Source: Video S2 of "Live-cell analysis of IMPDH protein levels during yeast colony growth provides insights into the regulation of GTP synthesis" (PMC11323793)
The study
The authors film budding yeast (Saccharomyces cerevisiae) held in a single layer in a CellASIC microfluidic chamber with constantly flowing medium, and measure in single cells the amount of Imd2, a form of IMP dehydrogenase, the enzyme for the first dedicated step of GTP synthesis.

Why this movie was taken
It is the guanine-supplemented condition (biological replicate B), to be compared with untreated cells. Strain KES002 makes Imd2-GFP from its own gene and Nhp6A-TagRFP-T, used to see nuclei and identify dead cells. Medium is synthetic complete with 400 µM guanine, which cells can convert to GMP without Imd2. One viewing field, 40× objective, 30 °C, single focal plane; the medium inlet is to the right. The frames appear to overlay DIC with GFP (green) and RFP (red), so yellow would be both; the colour key is not stated. Images were taken every 30 min for about 50 h. No clock or scale bar is visible.

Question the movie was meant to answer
With guanine supplied, how do cell growth, Imd2-GFP level and the RFP marker change over time and across the field?

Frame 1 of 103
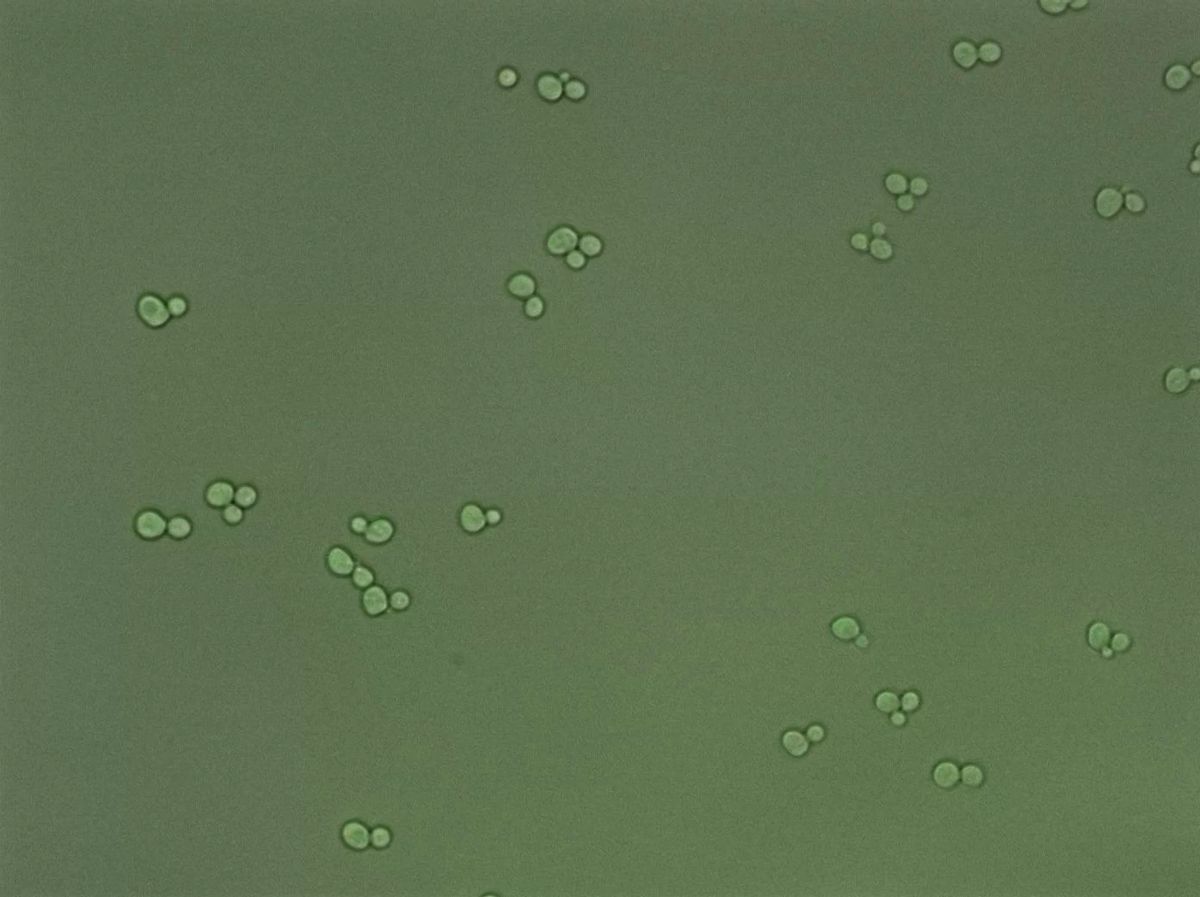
These budding yeast need GTP for RNA synthesis, translation and signalling, and they can make it by two routes. In de novo synthesis, IMP dehydrogenase (Imd2 and its relatives) oxidises IMP to XMP, which goes on to GMP. In salvage, Hpt1 joins guanine to PRPP to make GMP directly, bypassing Imd2. From other work, the IMD2 gene senses its end product: when GTP is plentiful, RNA polymerase II starts upstream and yields short, unstable transcripts, and when GTP falls it starts downstream and makes functional mRNA. Supplied guanine should therefore keep Imd2-GFP low, and the test is whether that holds as a growing colony changes its own surroundings.

The founder cells are actively dividing: nearly all are budded, as pairs or as triplets in which a mother probably still holds her last daughter while making a new bud. Small groups sit far apart, so crowding and competition for medium should be minimal. Imd2-GFP is at most faint, because cells barely exceed the uneven background, and autofluorescence or DIC contrast could account for that. Nhp6A-TagRFP-T does not yet stand out as distinct nuclei, perhaps because of display scaling, and no cell shows the strong red-channel signal that might suggest death.

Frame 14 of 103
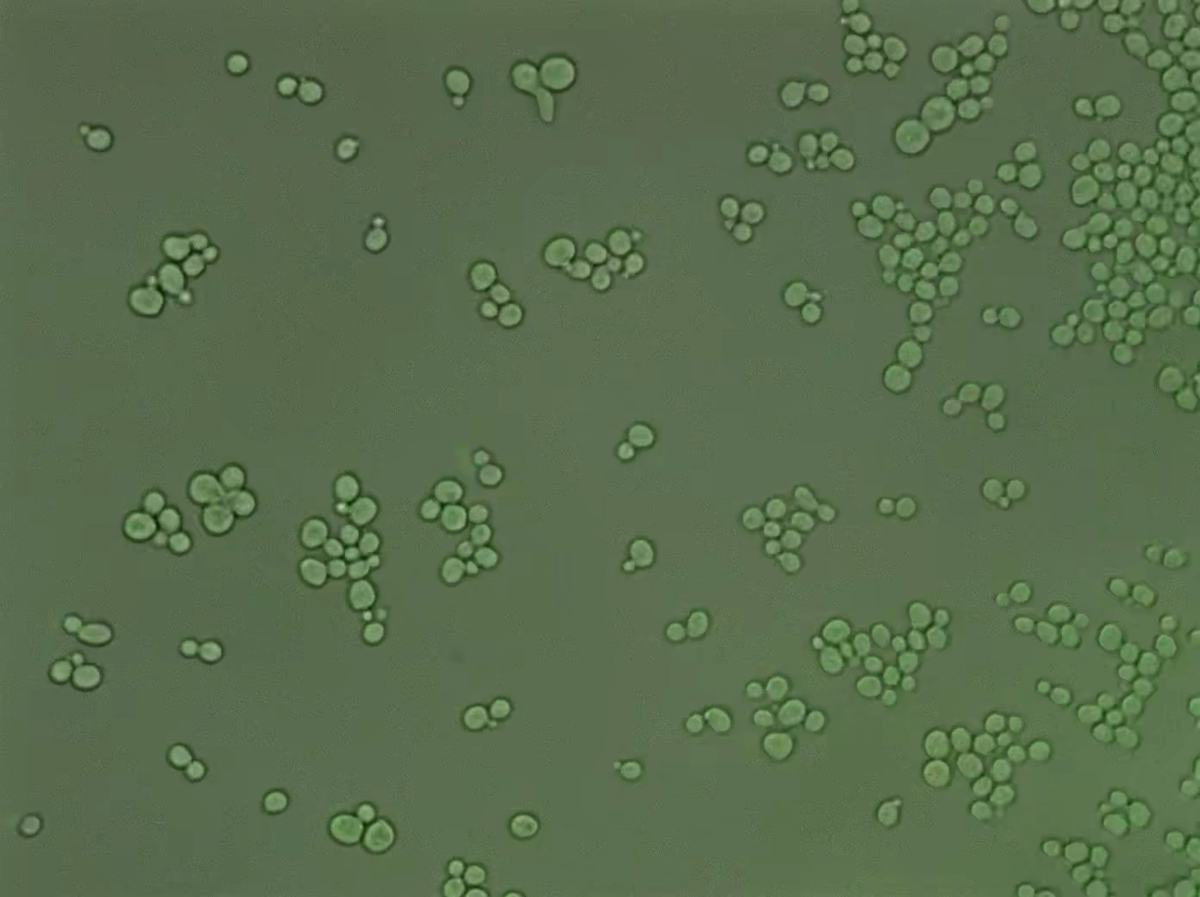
Over about 6.5 h the founders first grow more than they divide, then proliferation picks up. Through frame 7 (about 3 h) many are still pairs or small groups; by frame 14 several are budding clusters. Some founders enlarge conspicuously before adding cells, so biomass growth probably outran the cell cycle, perhaps through adjustment to loading or medium. One large pair now carries an elongated outgrowth, possibly a bud whose growth stayed polarised during a cell-cycle delay.

Division alone does not explain the crowding. Singles and pairs appear in formerly empty areas, so cells are also being carried in. A packed sheet of cells enters from the inlet side at frames 12–13 (5.5–6 h), yet by frame 14 it has broken up into scattered clusters while founders elsewhere stay in place. Growth cannot run backwards, so the flow or chamber pressure probably dislodged this loosely held edge. Cell counts therefore overstate the division rate.

Imd2-GFP shows no clear induction, in sparse or crowded cells; the brighter inlet-side haze includes the background. This fits guanine salvage sustaining GTP, although crowding is too recent to test depletion. No clear Nhp6A-TagRFP-T rise indicates widespread death.

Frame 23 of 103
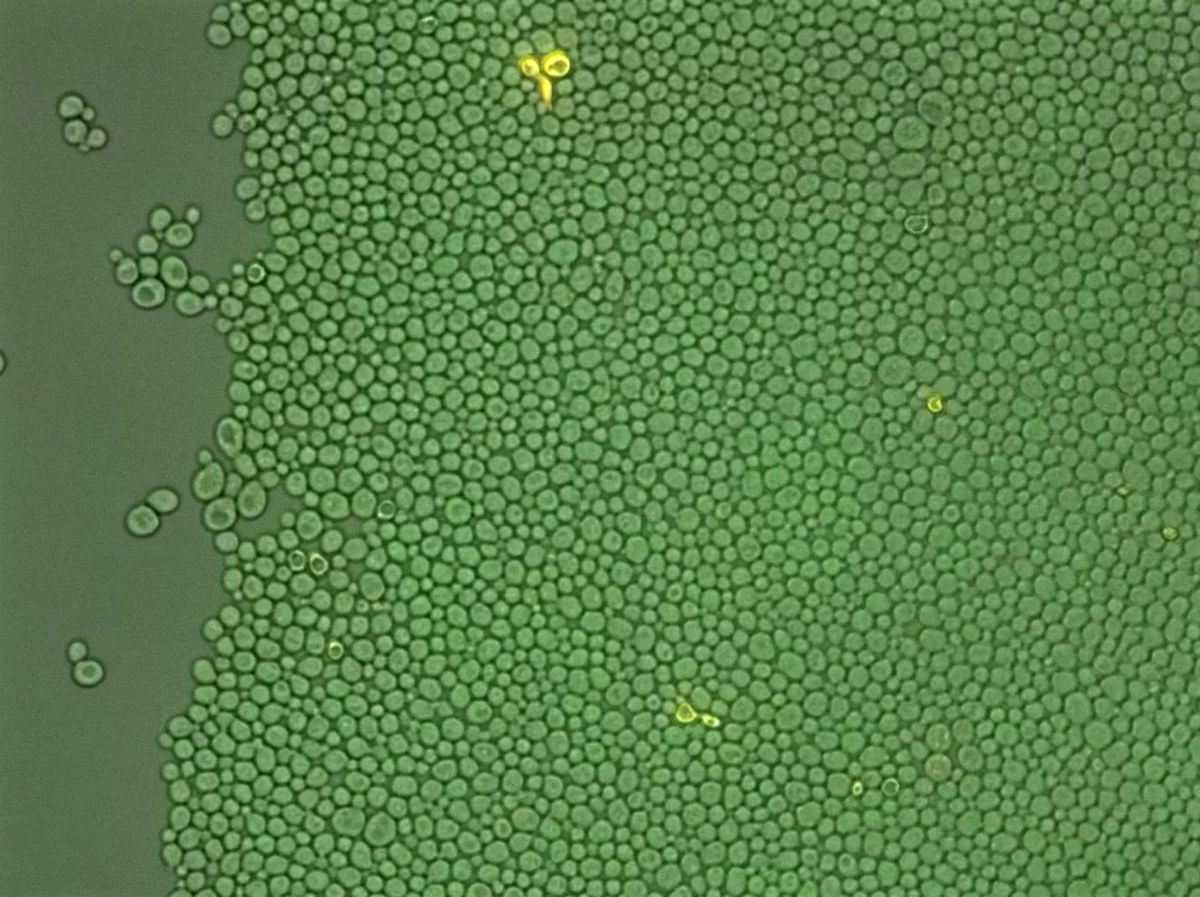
The colony has become a packed monolayer spreading from the inlet side. Its edge, scattered at frame 14, is back by frame 16 (7.5 h) and then advances nearly steadily, by about a tenth of the field's width every 30 min, until it covers roughly four-fifths of the field at frame 23 (11 h). Division within the packed layer, in view or upstream, probably drives this by pushing neighbours forward. Ahead of the front, several isolated pairs and clusters barely add buds after frame 19, so they contribute little to the cover. Upstream consumption may be starving them, but chamber confinement could also slow them.

The cell group with the elongated outgrowth turns shrunken and refractile in frame 15, then brightens strongly in both channels by frame 18, before the front reaches it. It has probably died, so crowding was not the trigger, and its outgrowth now looks more like a failing cell than a simple cycle delay. Dead cells often autofluoresce, so this is not evidence of Imd2 induction. A few more such cells appear by frame 23, but death remains rare.

Living cells show only a diffuse, slightly stronger Imd2-GFP-channel signal in the monolayer, inseparable from background. Untreated cells in the study's companion movie look equally dim when newly packed, so the effect of guanine cannot be read yet.

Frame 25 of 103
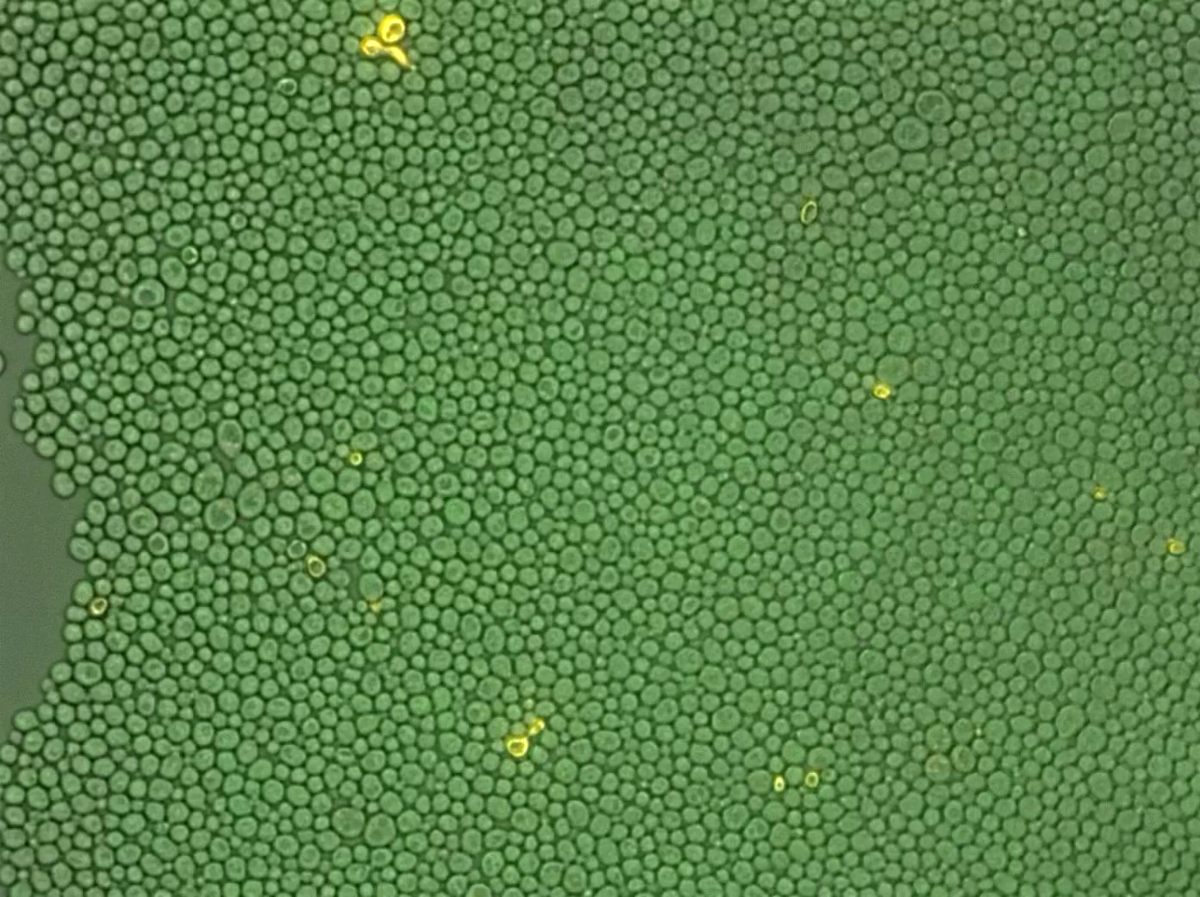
The colony is still growing and spreading rapidly, and the expansion appears to come from division throughout the visible monolayer. In 1 h, dead cells, which act as passive tracers, travel only slightly near the inlet and about three times as far in the downstream half. Simple pushing from upstream would move them all about equally, so cells within the field must be adding area.

The largest cells, including several isolated ahead of the front in frame 23, barely move as smaller neighbours flow around and engulf them. They are probably gripped between the chamber floor and roof, while small cells slide through.

Imd2-GFP remains diffuse, with no cell-specific induction even among crowded, growing cells. This is compatible with guanine salvage meeting their GTP demand, though packing is still too recent to show what guanine contributes. A few shrunken or ring-like cells become brighter in both channels, consistent with death, but they remain rare despite near-complete packing.

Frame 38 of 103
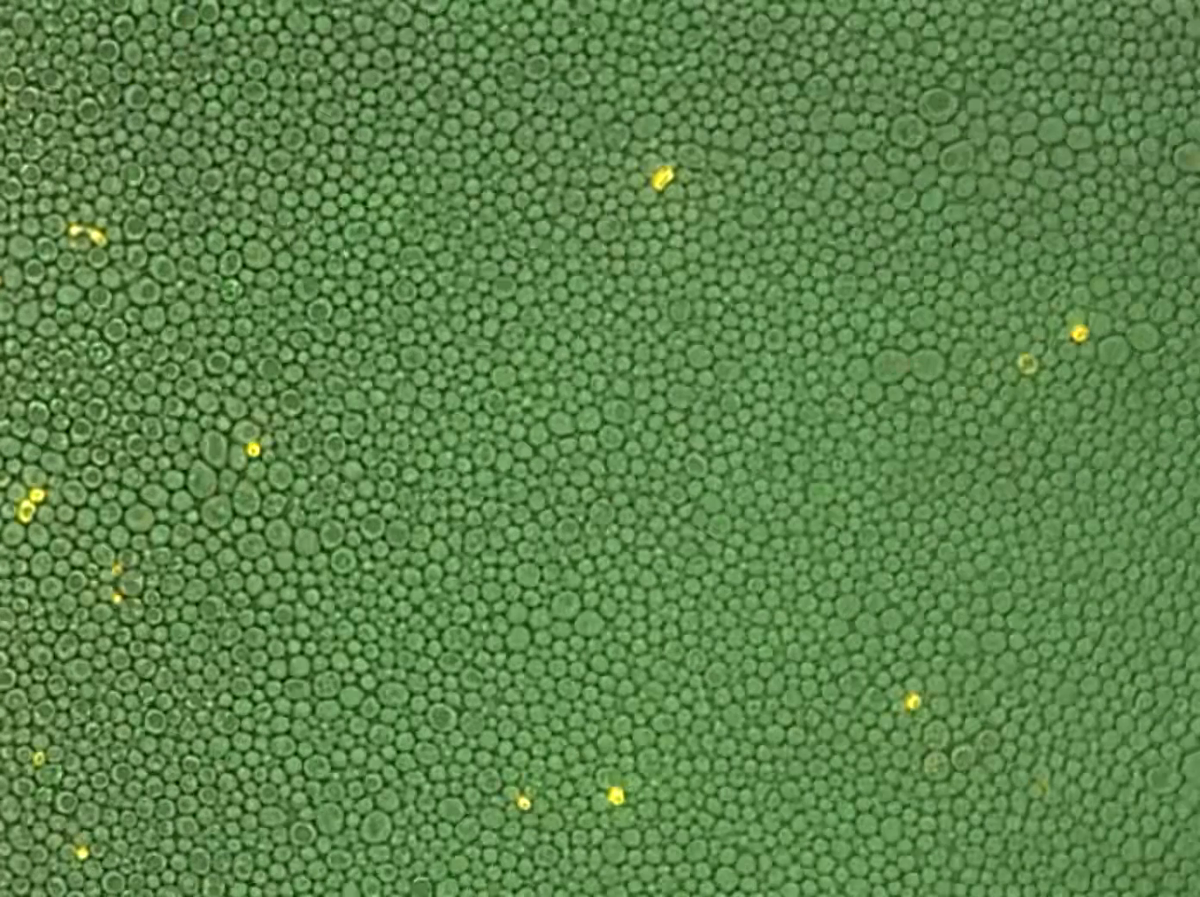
The colony is shifting from field-wide growth to growth mainly in its centre and inlet side. It fills the downstream gap by frame 27. Dead cells in that half drift downstream fast until about frame 33, then slow step by step and nearly stop by frame 38. One nearer the inlet barely moves at first, then is carried toward the inlet from about frame 31, fastest near frame 37. Divided cells thus now push against the medium flow, which needs continued growth close to the inlet. The slight movement I noted there marks where opposing displacements cancel.

From about frame 31, living cells farthest from the inlet develop prominent internal rings and granules, probably enlarged vacuoles, and this state spreads upstream. Depletion of glucose or another nutrient by upstream cells would explain both arrest and vacuolation; in other yeast monolayers, cells create such gradients themselves (PMC6624017). A focus shift could add to the rings.

These cells show no Imd2-GFP rise; the signal stays nearly level across the field. Untreated cells in the companion movie brighten markedly once packed, so guanine salvage is the likely reason, with lower demand after arrest contributing. The diffuse RFP-channel signal instead begins rising downstream, perhaps because Nhp6A-TagRFP-T is no longer diluted by growth, or from autofluorescence. Compact cells bright in both channels remain rare.

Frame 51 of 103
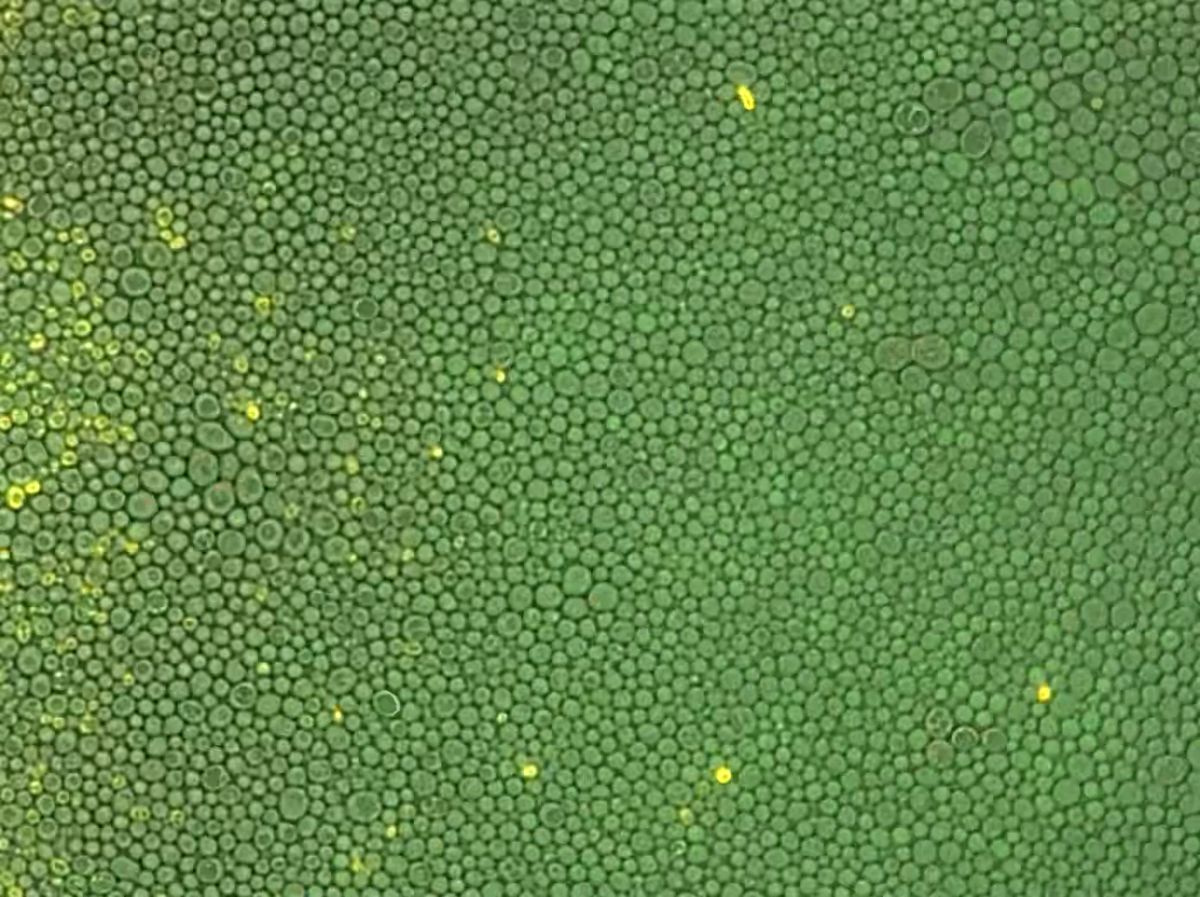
The colony's downstream end is passing from arrest into widespread, though incomplete, cell death. From about frame 42, scattered cells farthest from the inlet shrink to bright rims and light up in both channels, and by frame 51 they number in the dozens, with fewer farther upstream. At least one was refractile before it brightened, so structural failure probably precedes the signal, which is more likely autofluorescence than Imd2 induction. Intact neighbours persist beside them. The gradient favours prolonged starvation or accumulated waste over phototoxicity, which should strike the whole field. Death, rare until now, is thus a late consequence of the arrest.

Growth has slowed upstream too but has not ended: dead cells in the middle and inlet side are carried toward the inlet until about frame 45, then move much more slowly.

Intact downstream cells keep a nearly constant Imd2-GFP-channel signal while their diffuse RFP-channel signal keeps climbing, and this zone spreads upstream. The rise began while dead cells were rare, so their glow alone does not explain it; Nhp6A-TagRFP-T building up in arrested cells or autofluorescence could. A few large inlet-side cells brighten in the Imd2-GFP channel alone, perhaps modest Imd2 expression or simply greater thickness; there is still no broad induction.

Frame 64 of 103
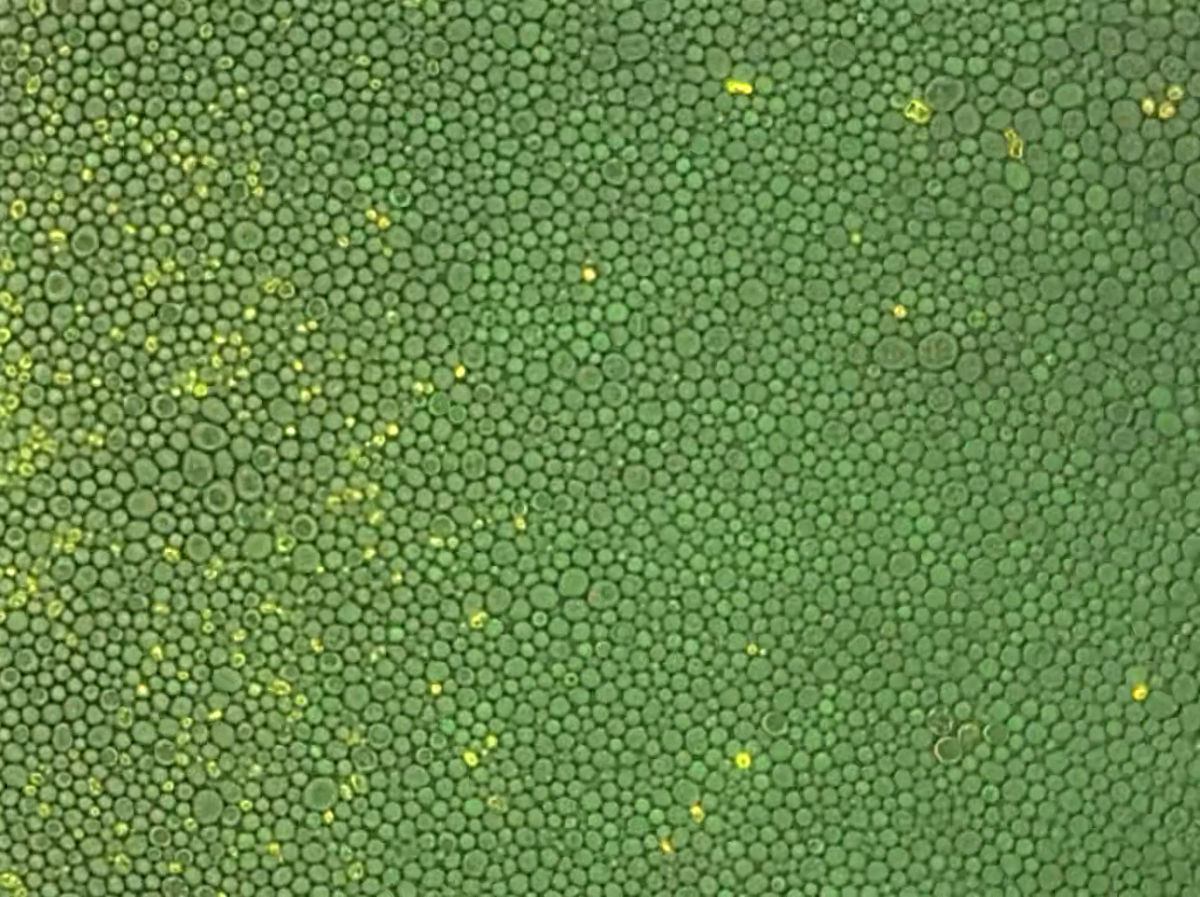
The colony is still gaining area slowly even as death spreads upstream. Dead cells, used as tracers, now separate along the flow axis: those on the inlet side creep toward the inlet, while those downstream drift away from it. The spread is greatest across the centre, by roughly a quarter or more in 6.5 h, so cells there must be dividing, enlarging or both. Farther downstream, tracers mostly move together, so those cells are largely being pushed, and some dead ones leave the field. Space freed by shrinking cells may help.

Death also appears among large cells near the inlet. One group already ring-like and refractile at frame 51 lights up in both channels by about frame 62, and another turns refractile by frame 60, then brightens. Structural failure thus precedes the signal, and starvation cannot easily explain these cases.

Living cells show no broad Imd2-GFP rise, and the inlet-side haze dims slightly, so salvage probably still supports the remaining growth. Their diffuse RFP-channel signal continues to rise, most strongly downstream and now also in the centre, so this change is advancing upstream with the zone of death.

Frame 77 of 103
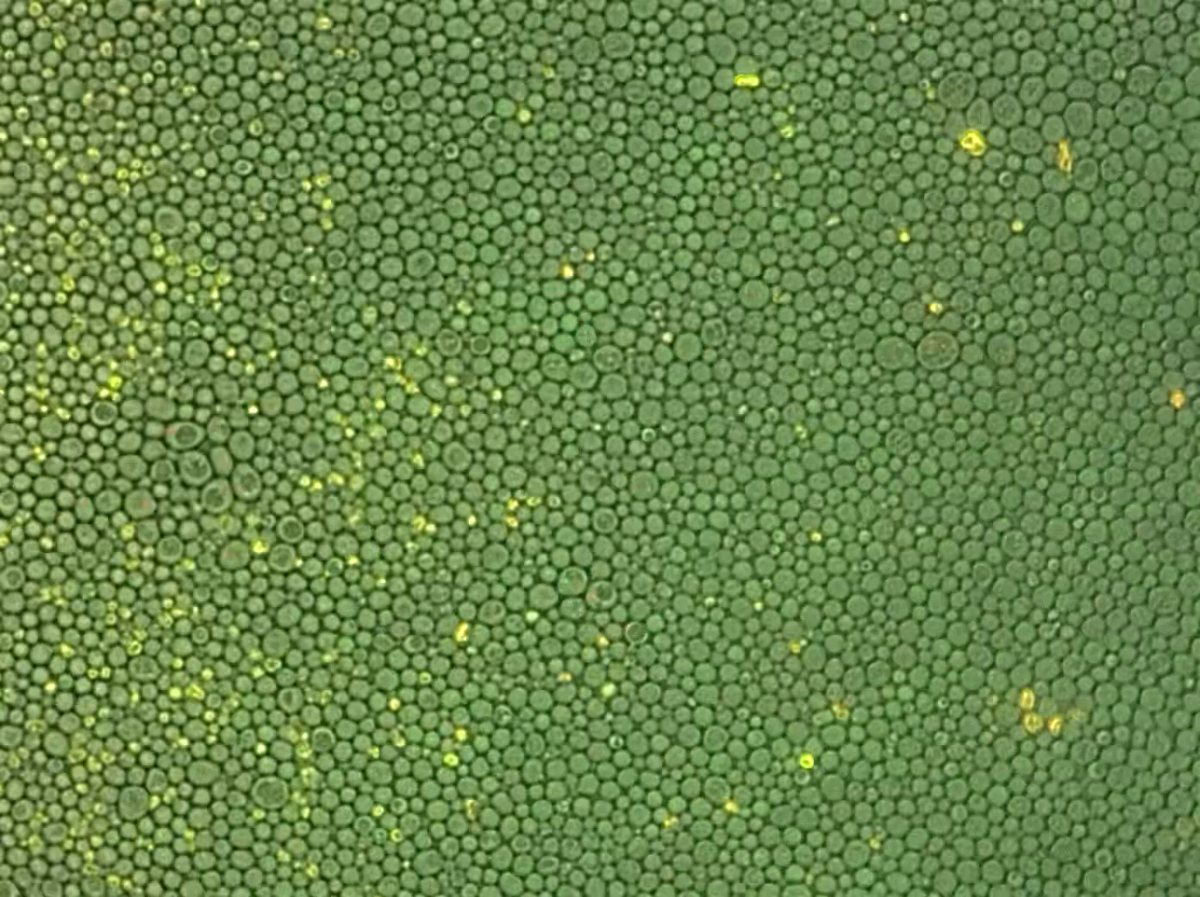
The colony keeps gaining area despite the deaths. Across the centre, dead cells separate along the flow axis by roughly 20–35% in 6.5 h, with no sign of a stall, so living cells there must still be dividing or enlarging. They push neighbours both toward the inlet and downstream. Parts of the downstream half now stretch by up to a quarter too, so some cells there are also adding area rather than only being pushed. Small downstream cells also slide past a cluster of large ones, which moves much less, supporting the idea that the chamber grips large cells.

Death continues at both ends. The ring-like, refractile large cells near the inlet light up in both channels over the first 3–4 h, again after their structure failed. New bright cells dot the centre, yet most cells look intact. Large downstream cells develop clearer internal compartments, probably swollen vacuoles, a likely sign of starvation.

Living cells show no Imd2-GFP induction. The inlet-side haze dims further, and a large cell that stood out in that channel fades, so any Imd2 rise there was not sustained. Salvage probably still supplies enough GTP, though slow growth also lowers demand. The diffuse RFP-channel rise in intact cells is now levelling off downstream.

